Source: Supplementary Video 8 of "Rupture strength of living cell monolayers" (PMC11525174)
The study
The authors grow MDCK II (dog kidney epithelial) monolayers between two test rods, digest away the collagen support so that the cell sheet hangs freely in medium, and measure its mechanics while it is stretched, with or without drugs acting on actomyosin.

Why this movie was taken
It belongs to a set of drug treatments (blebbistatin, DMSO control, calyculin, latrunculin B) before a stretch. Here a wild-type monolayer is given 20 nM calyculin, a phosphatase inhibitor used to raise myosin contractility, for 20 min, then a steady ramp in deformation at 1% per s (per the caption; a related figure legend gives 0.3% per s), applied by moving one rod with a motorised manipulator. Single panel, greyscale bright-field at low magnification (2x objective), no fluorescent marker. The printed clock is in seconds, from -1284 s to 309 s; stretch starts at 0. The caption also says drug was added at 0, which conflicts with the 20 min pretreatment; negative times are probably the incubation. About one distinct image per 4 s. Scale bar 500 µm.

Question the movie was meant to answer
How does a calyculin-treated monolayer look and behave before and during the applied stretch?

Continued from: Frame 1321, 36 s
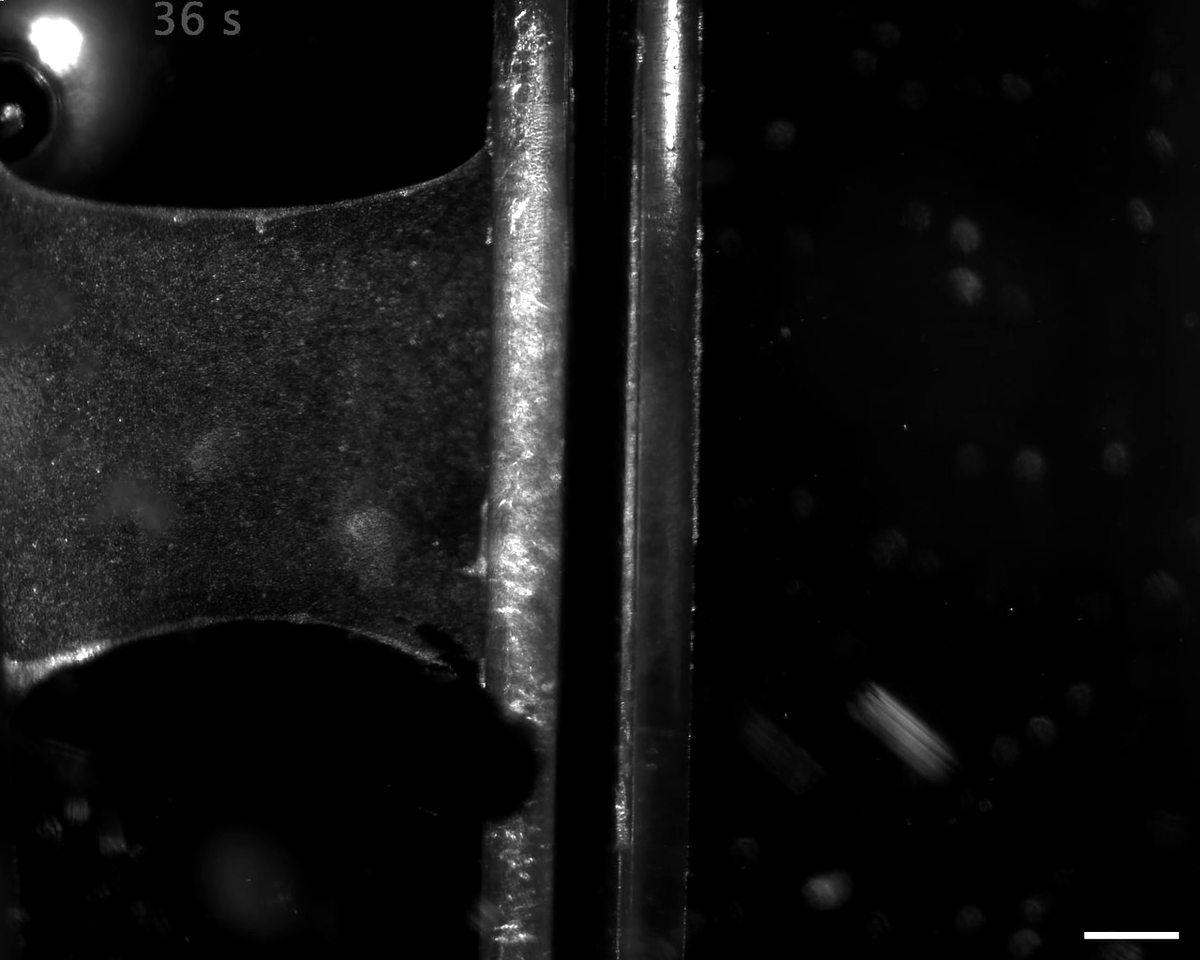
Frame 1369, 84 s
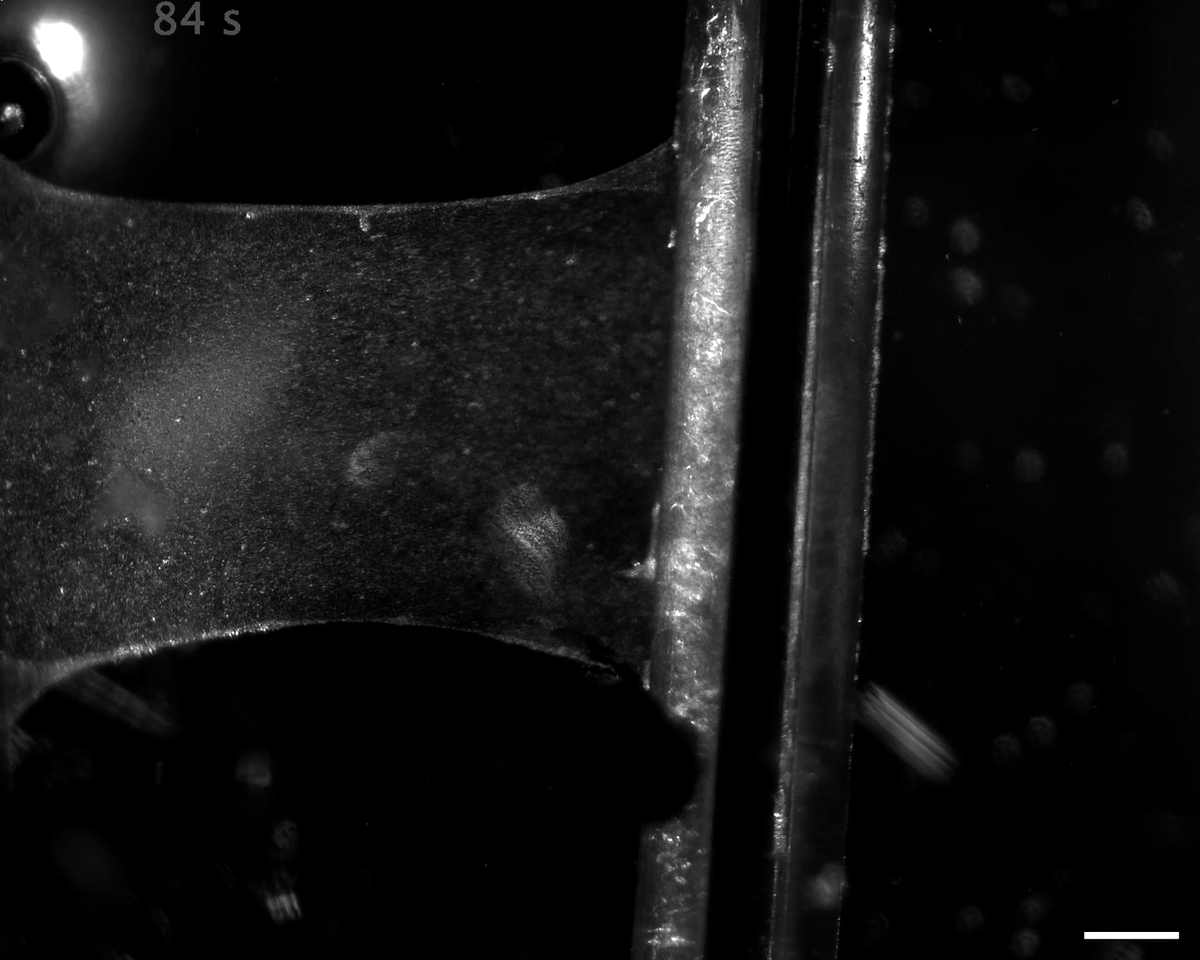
The monolayer has nearly doubled its span and is still intact. The rod moved steadily by another 900 to 1000 µm, so the gap is about 85% above its starting length, still near 1% per s. Specks through the interior follow in a straight-line profile, so strain there is even. It has reached about 65%, again three-quarters of gap strain, with the rest still supplied at the ends. The waist stays about as wide as before, so sheet area keeps rising. Cells have probably elongated and thinned greatly, by unfolding reserve membrane and remodelling cortex. In other suspended epithelia, keratin bears much of the load at such strains and desmosomes pass it between cells.

The hole in the ragged corner is drawn out into a longer, narrower slit, but no crack runs inward. A pale band appears where the upper rim meets the moving rod, probably a margin folded over on itself. The rod also tilts, its lower end lagging; tissue pull could contribute, but so could the mounting, so this is no measure of force or calyculin's effect.

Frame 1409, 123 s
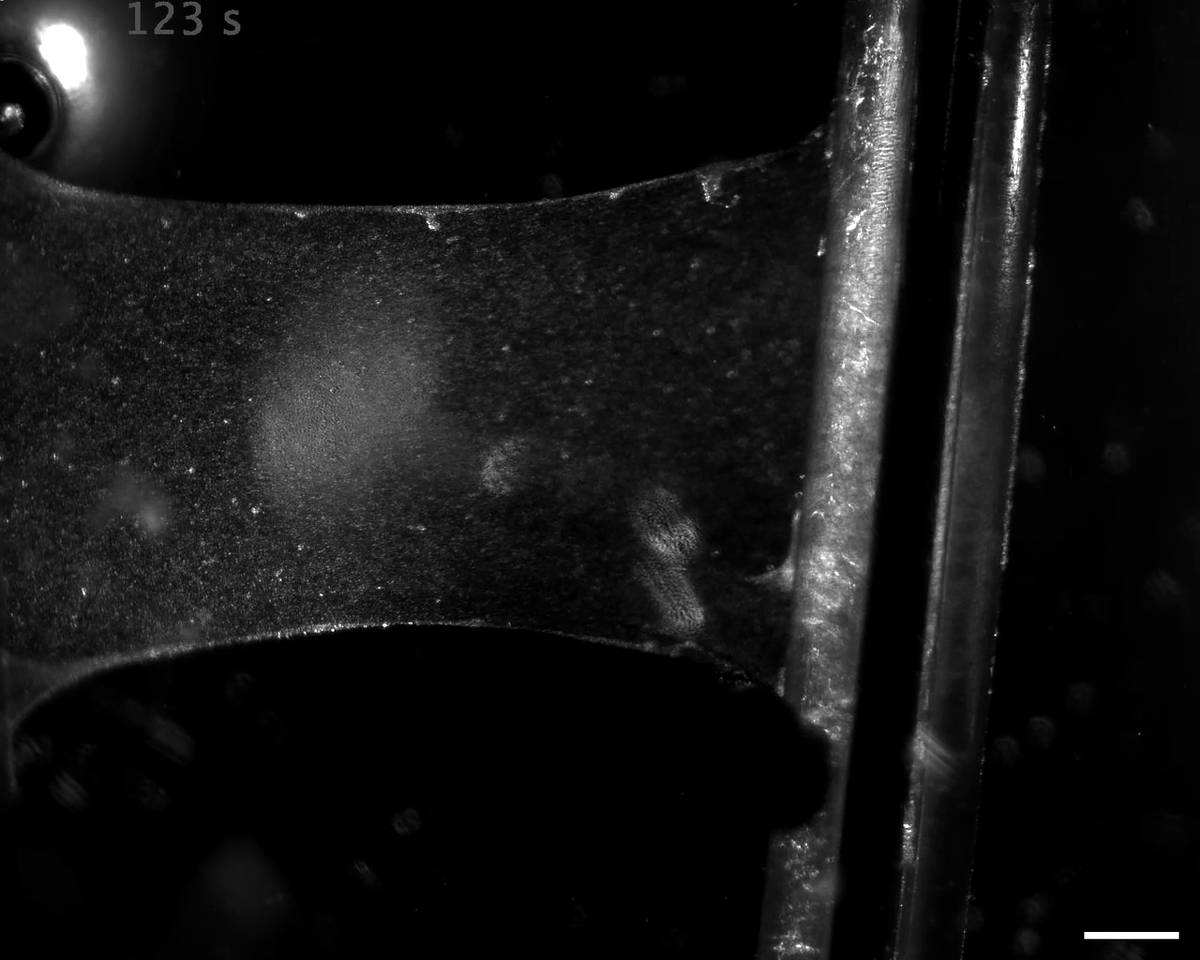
The monolayer now spans more than twice its starting gap and still has not ruptured. The rod moves another 750 to 800 µm at its steady rate, so gap strain passes about 120% and the interior has lengthened by nearly 100%, while the waist neither narrows nor splits. Cells are probably stretched and thinned further, with keratin and desmosomes likely carrying much of the load, as known from other suspended epithelia.

The main event is at the upper corner by the moving rod. The pale band there is a margin folded over onto the sheet. Its inner edge, held close to the rod until 99 s, springs back by 102 s into a bright, thickened scar, leaving a straighter rim. So sudden a release suggests that stretched cells lost a last attachment near the rod, a small local tear, but no crack enters the sheet. Tissue along the upper rim lags briefly: the kink advances about 43% of the rod's travel up to 105 s, then 52%. The slack supplied by the fold therefore unloads that edge for a moment, while the interior keeps stretching evenly.

At the opposite margin, the drawn-out slit narrows and the rim beneath it begins to break into beads. Calyculin's contribution remains unseen.

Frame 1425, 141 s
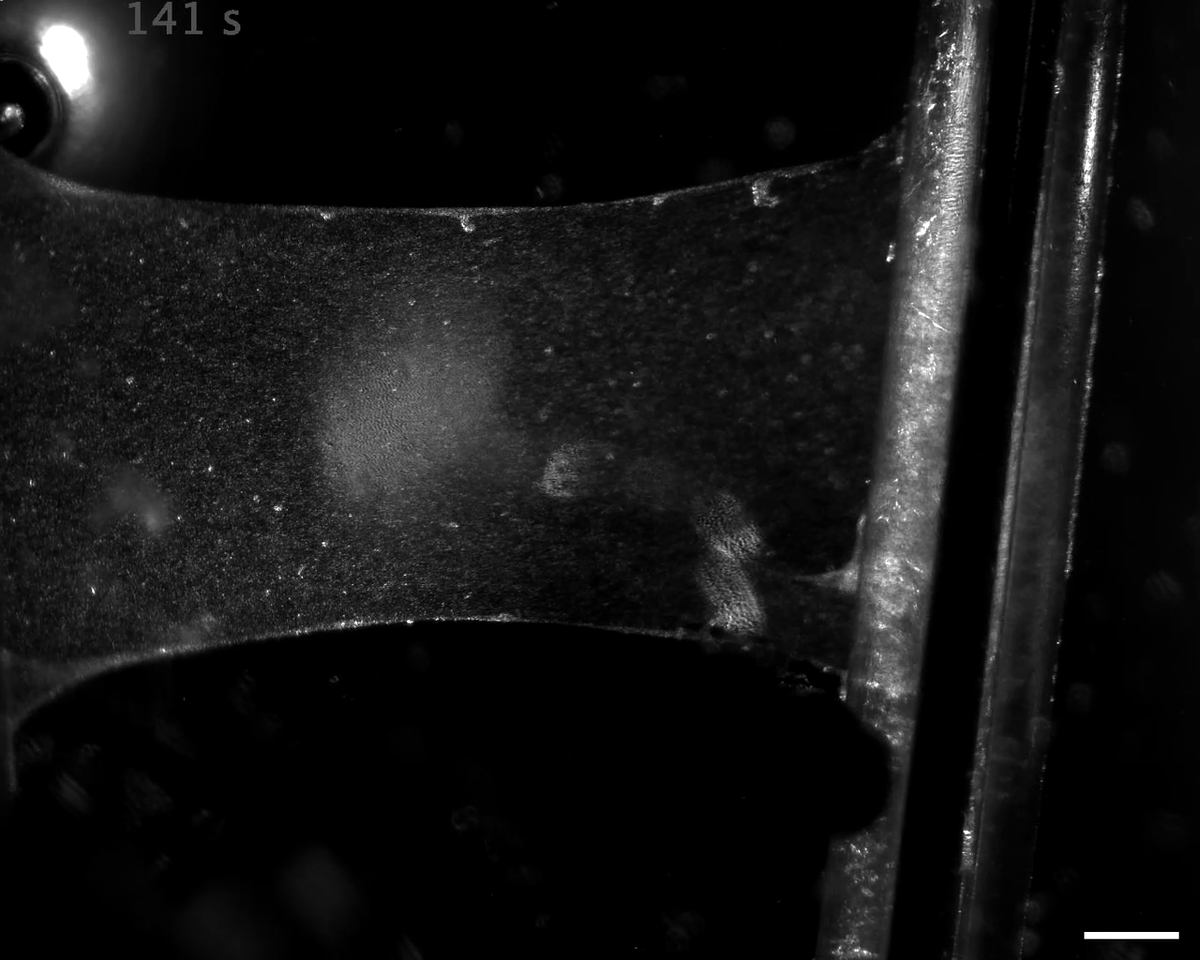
The monolayer remains continuous as the rod adds about 360 µm, taking gap strain to roughly 145%, but its end by the moving rod is now yielding unevenly. Specks through the interior still follow a straight-line profile, about 110% longer than at the start, and the waist narrows by at most 1–2%, so cells there are probably still stretching and thinning.

Along the upper rim, by contrast, the short segment between the scar-like remnant and the rod lengthens by about a fifth, while the gap grows only about 8%. Continued unfolding, softer tissue or slippage at the rod could explain this.

Lower on the same rod, a bright tongue of tissue draws out into a longer, thinner spike, perhaps a crease or cells peeling from their anchorage. The rim under the old hole also frays, with small dark gaps and strands at its edge. Junctions or attachments may be failing locally, yet no crack runs inward. The broad glowing patches outrun nearby specks, so they are probably reflections rather than moving tissue. Calyculin's contribution remains unresolved.

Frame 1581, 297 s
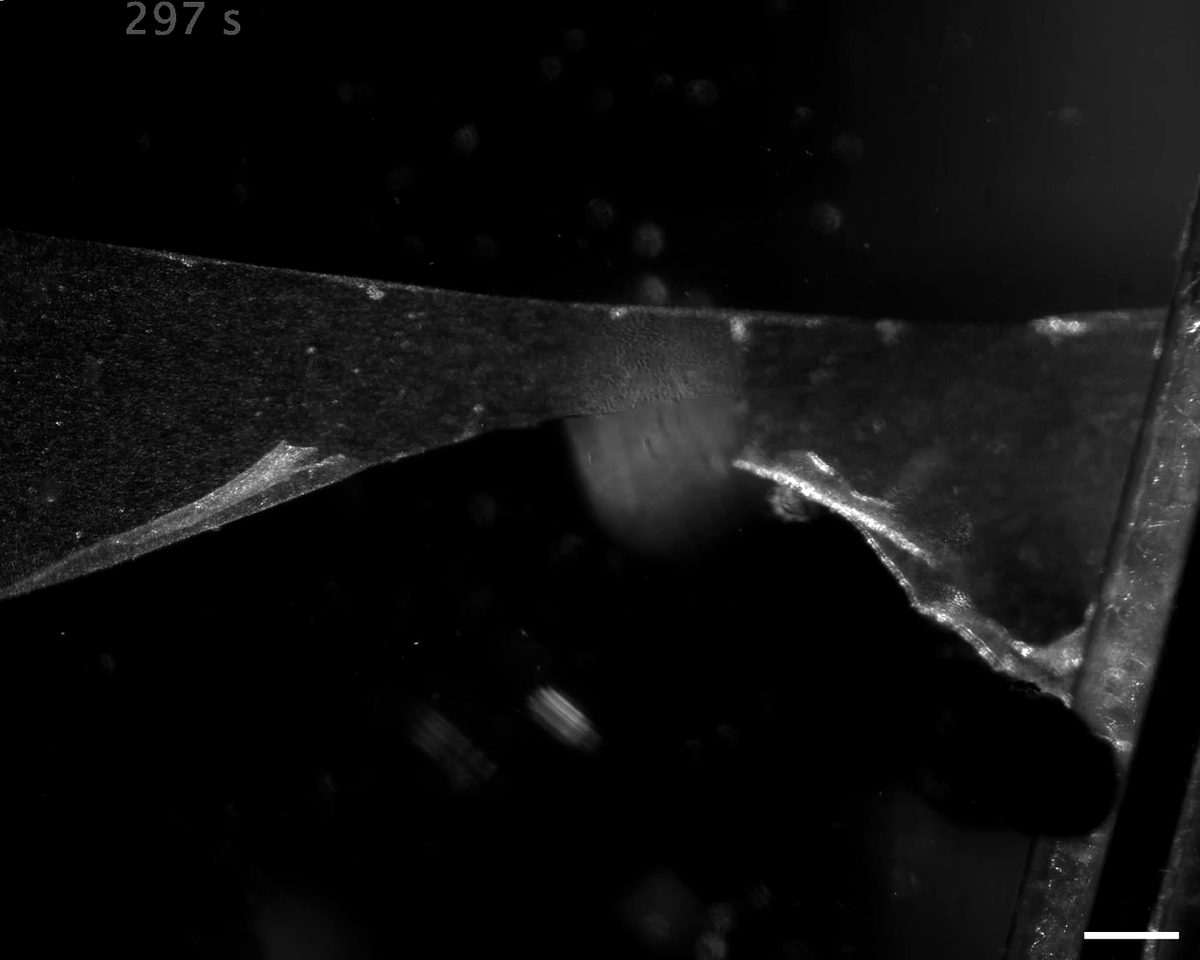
The monolayer is tearing. The rod keeps its steady rate to 297 s, so gap strain is about 270% by 270 s, with the waist narrowed gradually by about 15%, and near 300% at the end. A notch opens in the lower margin between 276 and 282 s. It deepens slowly at first, then jumps by about 0.4 mm between 288 and 291 s and slows again. By 297 s it leaves a bridge some 550 µm wide, about 30% of the waist 27 s earlier. Fracture thus advances in bursts under steady loading.

Its precursor lies where the rim ran under the old hole. By 186–195 s the bright rim ends abruptly there, at the inner end of the frayed stretch, and between 201 and 207 s its broken end curls inward as a bright flap. Neighbouring cells then probably carried more stress, and the notch opens beside this flap. After fracture begins the flap recoils away from the moving rod, and both freed edges fold as tension is released.

Cells probably separate at junctions once cadherin and desmosome bonds are overloaded, but ruptured cells would look similar. The rod anchorage beside the ragged corner holds, so failure lies in the tissue. One treated sheet cannot show calyculin's contribution. The broad glow now overlies empty medium, confirming it is not tissue.

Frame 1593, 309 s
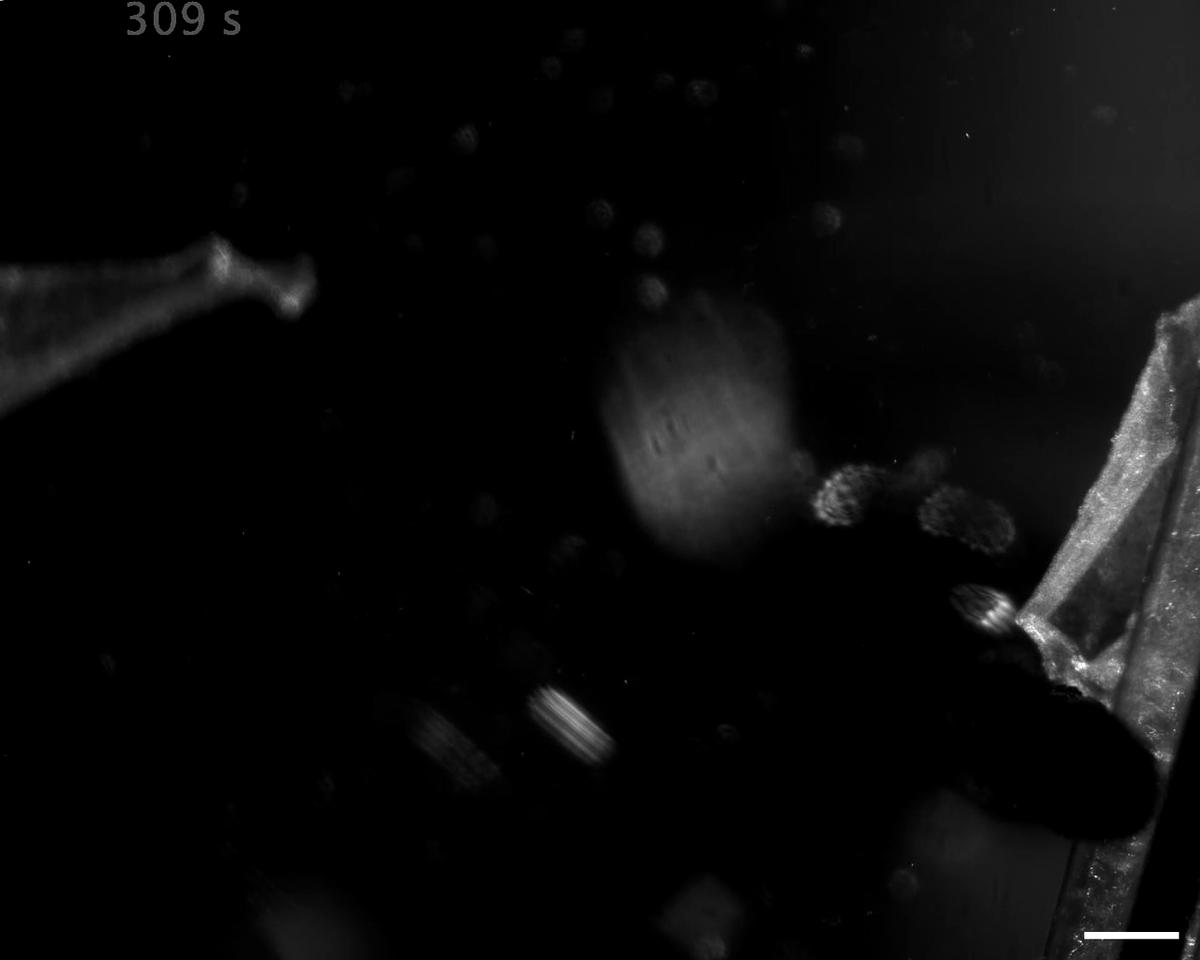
The monolayer breaks completely, and its two halves recoil. At 300 s the crack has advanced from the lower margin, leaving a bridge of roughly 350 µm; by 303 s that bridge is gone, at a gap strain near 300% if the rod kept its rate. As tissue was lost, the remaining cells probably bore more stress, a runaway in which junctions or cells fail in succession.

By 303 s the stumps already stand almost 3 mm apart. The far stump then withdraws by about 0.5 mm and 0.3 mm in successive 3 s steps. The fast phase fits release of stored elastic tension, probably in keratin and actin; the slower one suggests viscous relaxation, perhaps with myosin contraction.

The near stump folds into a bright, doubled band, while the far stump crumples and leaves focus. Apical–basal tension imbalance probably drives curling. The near rod's anchorage survives, confirming failure within the tissue. Calyculin's effect still needs the DMSO comparison.

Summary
A suspended MDCK monolayer carries load only through its cells, their junctions and its rod anchorages. From -1284 to -9 s, probably the calyculin incubation, the sheet stayed anchored and intact except for a small hole already present at one lower corner. It narrowed slowly by 2.2%, so any rise in myosin pull was held at nearly fixed length.

From 0 s one rod moved away at about 1% of the original gap per second. The interior stretched evenly, at about three-quarters of the gap strain up to 195 s, the rest of the length coming from the sheet's ends. The waist barely narrowed up to about 145% gap strain (141 s), so cells probably elongated and thinned. Keratin and desmosomes probably carried much of the late load, as known from other suspended epithelia.

A folded upper margin sprang free at 99–102 s. The lower rim beneath the old hole frayed, broke, and curled as a flap at 201–207 s. A crack opened beside it at 276–282 s, advanced in bursts and severed the sheet by 303 s, near 300% gap strain. The stumps recoiled, and by 309 s had folded and crumpled.

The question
The movie answers this partly. It describes the behaviour clearly: a slight slow narrowing before stretch, intact extension to more than twice the starting gap despite local fraying (15–141 s), and fracture from the lower margin followed by recoil (276–309 s). It does not show that calyculin raised contractility. The rods hold length fixed, and neither force nor phosphorylated myosin is shown. The study's DMSO-treated sheet also narrows by 2.2% during its 20 min wait. When stretched at a similar rate it begins to tear beside its moving rod at about 265–271 s, close to the time here. One sheet of each kind cannot establish or exclude a drug effect on extensibility, rupture strain or recoil, and the caption's conflict over drug timing adds doubt.

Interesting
1. Rupture began where the lower rim had run beneath a hole present from the start, while the nearby anchorage held. The DMSO sheet also tore first near a corner of its moving rod. Edge defects may set tissue strength more than average junction strength. Confidence is moderate, from few sheets. Test: compare smooth and deliberately notched margins, imaging E-cadherin and desmoplakin at the crack tip.

2. The waist barely narrowed while the gap more than doubled, so projected area rose greatly, and interior strain stayed near three-quarters of gap strain. Cells may draw on folded membrane and thin, although clamping a wide sheet also limits narrowing. Area gain is fairly certain; its cellular source, and whether the end length comes from tissue hidden behind the rods or drawn off them, are guesses. Test: confocal imaging of cell height, volume and membrane folds, including cells at the rod edges.

3. The far stump withdrew about 0.5 mm, then 0.3 mm, in successive 3 s steps, and the near stump folded into a doubled band. Elastic recoil followed by viscous or myosin-driven shortening could explain this. Slowing and folding are clear; mechanism is uncertain, and medium drag may contribute. Test: high-speed recoil imaging with blebbistatin, DMSO or keratin depletion.

